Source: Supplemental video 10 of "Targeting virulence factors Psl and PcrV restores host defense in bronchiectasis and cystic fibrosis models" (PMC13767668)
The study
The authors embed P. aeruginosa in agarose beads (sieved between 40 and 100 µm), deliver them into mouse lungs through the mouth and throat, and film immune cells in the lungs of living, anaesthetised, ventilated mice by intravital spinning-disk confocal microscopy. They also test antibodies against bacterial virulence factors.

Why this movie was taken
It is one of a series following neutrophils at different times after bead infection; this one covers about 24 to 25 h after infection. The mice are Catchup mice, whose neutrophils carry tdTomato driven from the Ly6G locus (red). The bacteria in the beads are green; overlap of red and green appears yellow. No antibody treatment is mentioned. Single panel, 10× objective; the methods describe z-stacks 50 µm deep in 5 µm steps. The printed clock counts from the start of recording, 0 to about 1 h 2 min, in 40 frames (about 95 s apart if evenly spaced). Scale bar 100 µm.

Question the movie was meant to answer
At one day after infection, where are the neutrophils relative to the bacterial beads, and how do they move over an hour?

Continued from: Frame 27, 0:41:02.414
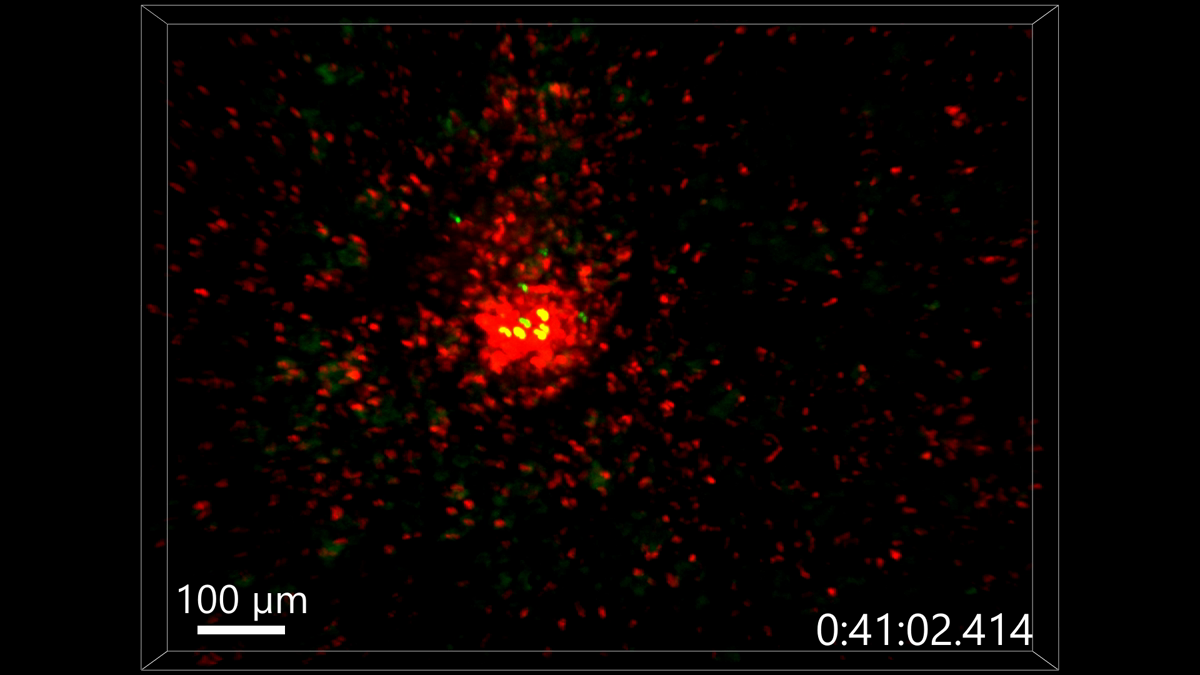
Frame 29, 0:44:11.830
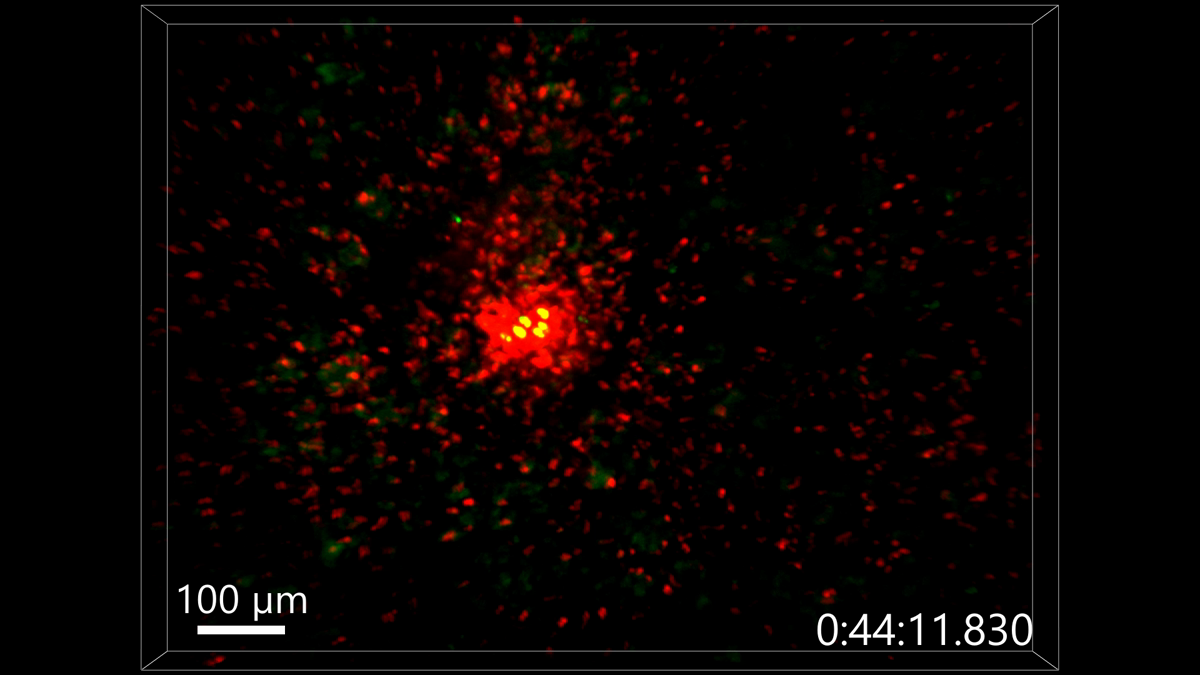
The neutrophils keep the core bacteria enclosed, while the outlying foci fade. Four central foci stay bright at fixed positions, and the one between the others becomes stronger. The focus deepest in the solid flank falls to a speck by 43 min, then partly returns as two small spots by 44 min. That quick return favours masking or a depth change over killing. The focus nearest the looser crowd nearly vanishes by 43 min and is not visible at 44 min, while the one at the far edge weakens. Local killing is possible, but a tilt of the tissue could dim the margins and spare the core. The faint focus in the looser crowd drops out of view again, as it has before, so its loss says little about killing.

The cluster's underside becomes more ragged, probably as marginal neutrophils rearrange, without sustained outward spread. Away from it, neutrophils sit against the same edge of one diffuse patch in all three frames as others nearby reshuffle. This is the patch about 180 µm away that neutrophils were already touching at 19 to 27 min, so they may be holding to a macrophage or being replaced there. The isolated bacterial object still draws no swarm.

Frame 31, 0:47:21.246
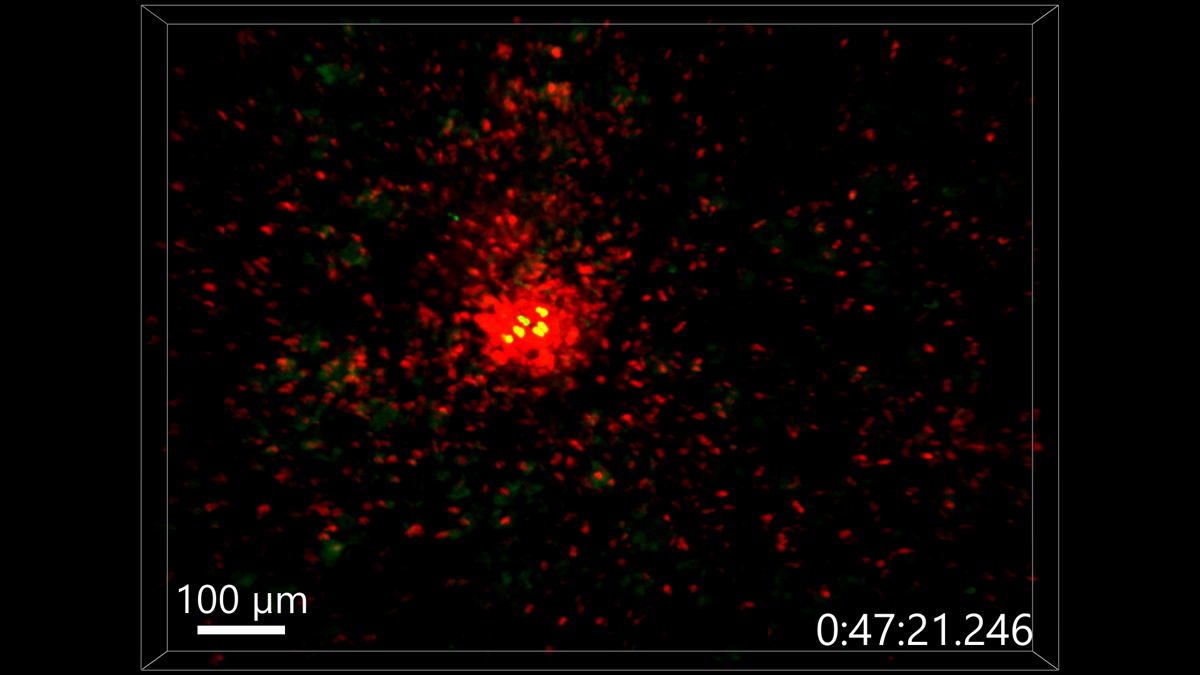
The neutrophils keep the bacteria enclosed, and the focus deepest in the solid flank has survived again. It was two small spots at 44 min, and is a single compact spot by 46 min and brighter at 47 min, so its loss was masking or depth rather than killing. One central focus now looks smaller and less overlapped by neutrophil signal, while others, with the isolated object, look elongated or doubled, so tissue motion could account for it. The far-edge focus is lost at 47 min; given its earlier returns, that is not yet clearance.

The dense mass becomes more confluent without clear outward growth, and a small gap opens on its underside, probably as neutrophils repack, though depth may contribute.

At the diffuse patch, two neutrophils lie along one edge at 46 min; at 47 min one is over the centre, roughly 10 to 15 µm away, and a dimmer one remains at the edge. A single crawling cell could cover that in one step, perhaps probing a macrophage. Another patch's bright neutrophil dims, so cells may turn over while such patches stay in contact with neutrophils.

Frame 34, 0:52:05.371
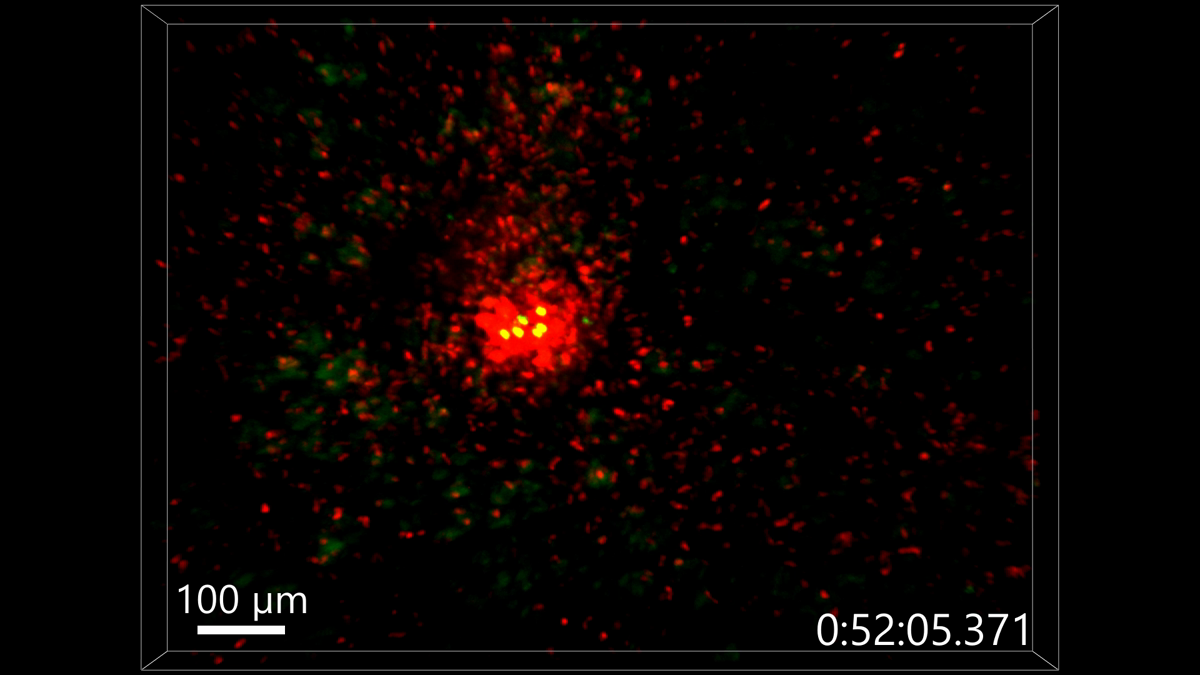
The neutrophils keep the bacteria enclosed, and two foci that seemed lost have returned. The focus deepest in the solid flank falls to a speck at 49 min but is bright again by 52 min at the same place. The far-edge focus, absent at 47 min, reappears faintly and is clearer at 52 min, so its loss was not clearance. The focus nearest the looser crowd also returns weakly at 49 to 50 min, then fades. The isolated object, bright until then, dims sharply as the first two recover; a tilt or depth shift fits these opposing changes better than killing and regrowth.

The dense mass changes outline without expanding, probably as marginal neutrophils repack, and scattered cells still show no visible convergence.

At the diffuse patch, a neutrophil lies toward one side at 49 min and over the centre at 50 and 52 min, so contact there is sustained, either by one cell moving about on it or by a succession of visitors. Macrophage uptake of a neutrophil is possible but unproven.

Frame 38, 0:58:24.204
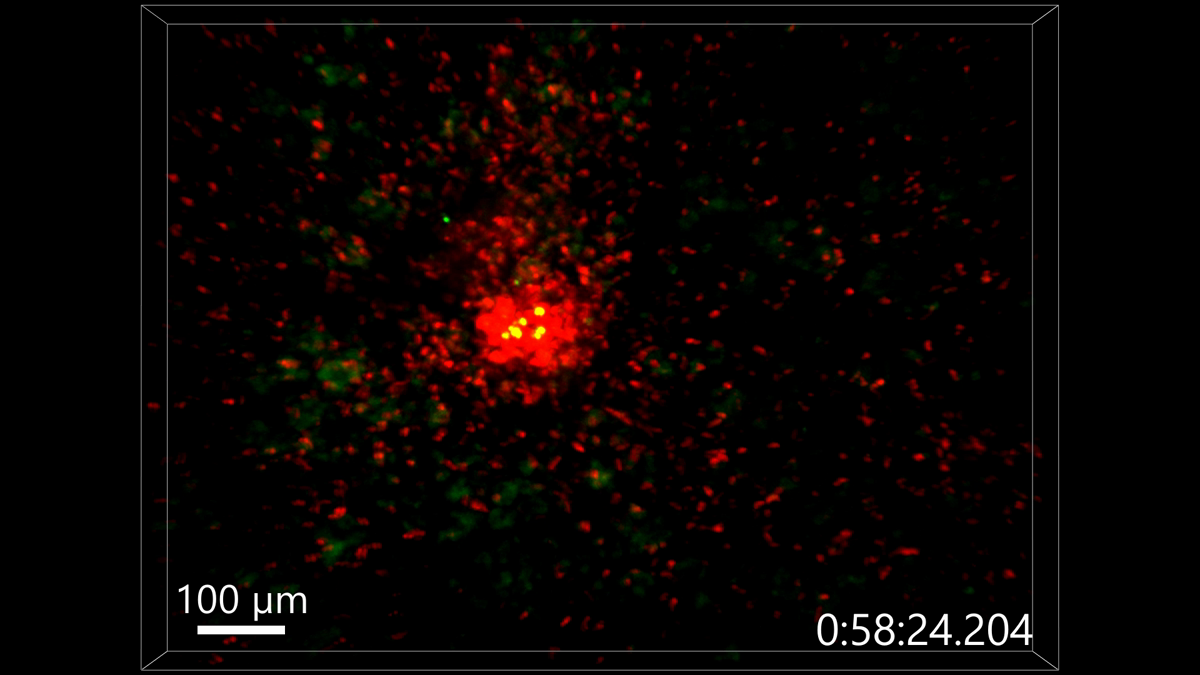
The neutrophils still hold the bacteria in place, and the outlying foci now change in opposite directions again, strengthening the case for tissue tilt over killing. The isolated object recovers from 54 min and is bright by 55 min, while the far-edge focus weakens and can no longer be made out by 57 min. The focus nearest the looser crowd returns at 54 min, peaks around 55 min and fades. All five core foci persist; the one deepest in the solid flank looks smaller at 58 min, but it has rebounded from such dips before.

Just outside the solid flank, a loose group of neutrophils becomes brighter and more crowded from 55 min, with about 30 resolvable cells where 24 lay at 52 min. The opposite side of the cluster shows no such rise, so a general change in depth does not explain it; these could be local arrivals, though a local shift could still reveal cells already there. The dense mass itself does not expand. At the diffuse patch, the central neutrophil signal weakens at 55 min but is back by 57 min and moves off centre at 58 min, so contact continues. It may be a cell crawling on a macrophage; uptake remains unproven.

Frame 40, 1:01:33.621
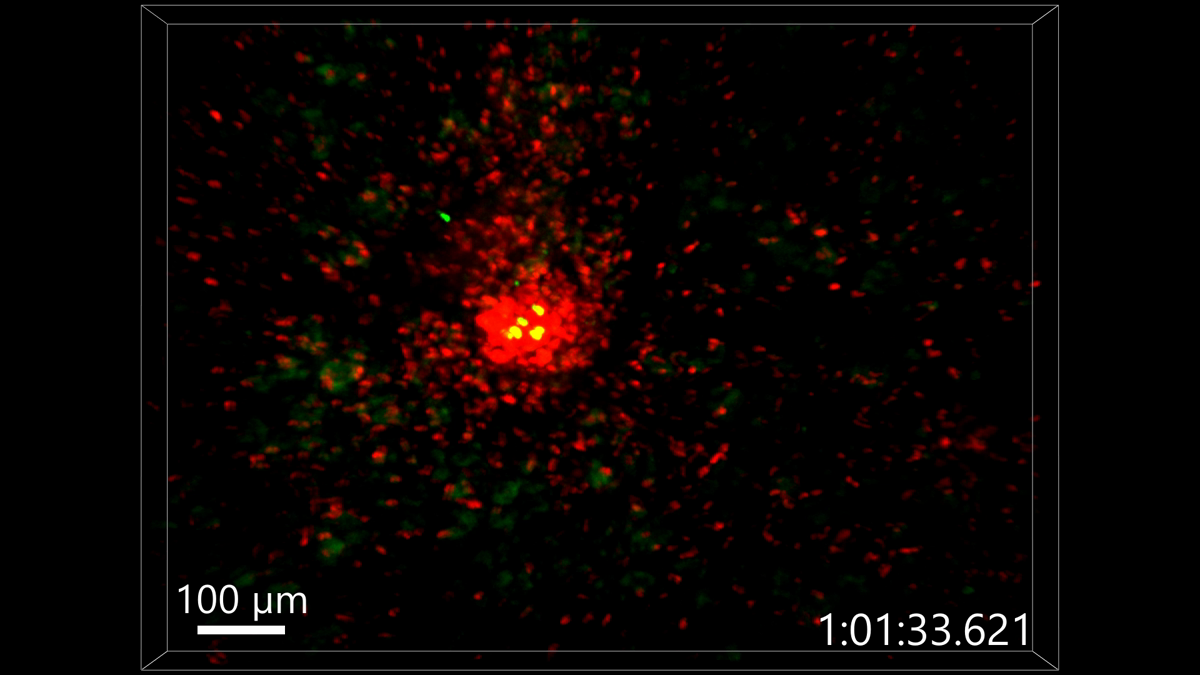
The neutrophils end the hour as they began it, packed around bacteria they have enclosed but not visibly cleared. Four core foci stay bright. The fifth, deepest in the solid flank, is separate at 60 min but by 61.5 min is at most a shoulder on its neighbour; its earlier rebounds argue against calling that killing. The core foci enlarge and one elongates in the same direction as the isolated object, so tissue motion explains this better than growth. The far-edge focus reappears faintly at 60 min and is lost again.

The loose group outside the solid flank remains crowded, making a brief fluctuation less likely, though depth could still contribute. The dense mass becomes more confluent with little expansion.

Over the hour, the main foci crept about 20 to 25 µm toward the solid flank, while the mass's outline on that side moved only about 10 µm and its other side not at all. The bacteria were therefore displaced within the mass, perhaps as neutrophils pushed or the gel turned or deformed. Scattered neutrophils stayed partly mobile, without general convergence but with modest crowding beside the flank. That fits containment, probably with bacteria sheltered in agarose, but balanced arrival and departure, or killing matched by regrowth, would look similar without tracking or viability markers.

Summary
Neutrophils leave lung capillaries to fight infection, but a bacteria-laden agarose bead is too big for one cell to engulf, so they gather around it. At 24 h after infection, the Ly6G-tdTomato cells already form a dense mass about 100 µm across around several bacterial foci, probably microcolonies in one bead. Through 62 min the mass changes outline and its area drifts up by only about 9%. Scattered neutrophils mix slow and fast behaviour: roughly 40 to 55% are matched by a cell within 5 µm at the next 95 s step, far above chance, and the rest rearrange. Foci that fade, such as one reduced to a speck at 27 min, often return by 30 to 31 min, favouring masking or depth change over killing. At the start one focus dominates; from about 31 min four or five are similarly bright. The area of bright bacterial signal in the core grows about 1.7-fold by 30 min and then levels off. Growth is possible, but steady division would not be expected to stop there, and tissue motion also doubles and enlarges foci. From 55 min, loose neutrophils beside one flank are more crowded. The movie fits containment without visible clearance, though killing balanced by regrowth would look similar.

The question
Partly answered. Location is clear: neutrophils are most concentrated around the main bacterial foci throughout. A looser crowd extends from one side, and many single cells lie in the surrounding lung. Many are probably intravascular: in the authors' 168 h movie, intravenous anti-Ly6G labels about half of the scattered cells. Projection through the stack cannot show whether cells touch, enter or engulf the bead's contents. On movement, the phase of massive recruitment is over: in the authors' 3 to 6 h movie the mass grows more than tenfold, but here it barely changes. Cell counts across the field are steady, with a modest late rise beside the solid flank. Steps of 95 s in a crowded field prevent reliable tracking of the fast cells, so their speed, directional bias, blood-borne passage and turnover within the mass remain unresolved.

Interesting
The main foci creep about 20 to 25 µm toward the solid flank over the hour, while diffuse patches move only a few micrometres. The mass's outline moves about 10 µm on that flank and not on the opposite side, so bacteria are displaced within the mass. A focus at the far edge goes the other way, and its distance from the main focus widens from about 55 to 80 µm. Neutrophils may be pushing, or the gel may be turning, deforming or breaking up. I am fairly sure of the displacement, not its cause. Label the agarose and alveolar walls, and compare neutrophil-depleted mice.

A bacterial-channel object about 160 µm from the main focus, at the border of the looser crowd, persists all hour without a neutrophil mass of its own. It may hold dead bacteria, sit inside a macrophage or signal too weakly. I am confident of the absence of a separate swarm, but not of its identity. Use viability and macrophage markers.

Diffuse bacterial-channel patches roughly double in brightness over the hour at nearly fixed positions, and neutrophils favour them: neutrophil signal covers about three times more of the patches than of neighbouring tissue, and one patch about 180 µm from the bead has a neutrophil on it in every frame. They may be macrophages holding bacterial debris or simply autofluorescing; in the authors' 24 h macrophage movie, labelled macrophages carry more of this channel's signal than surrounding tissue, but most such signal lies outside them. I am fairly confident of the association, and unsure of the patches' identity and why they brighten. Label macrophages and image uninfected Catchup mice and mice given sterile beads.

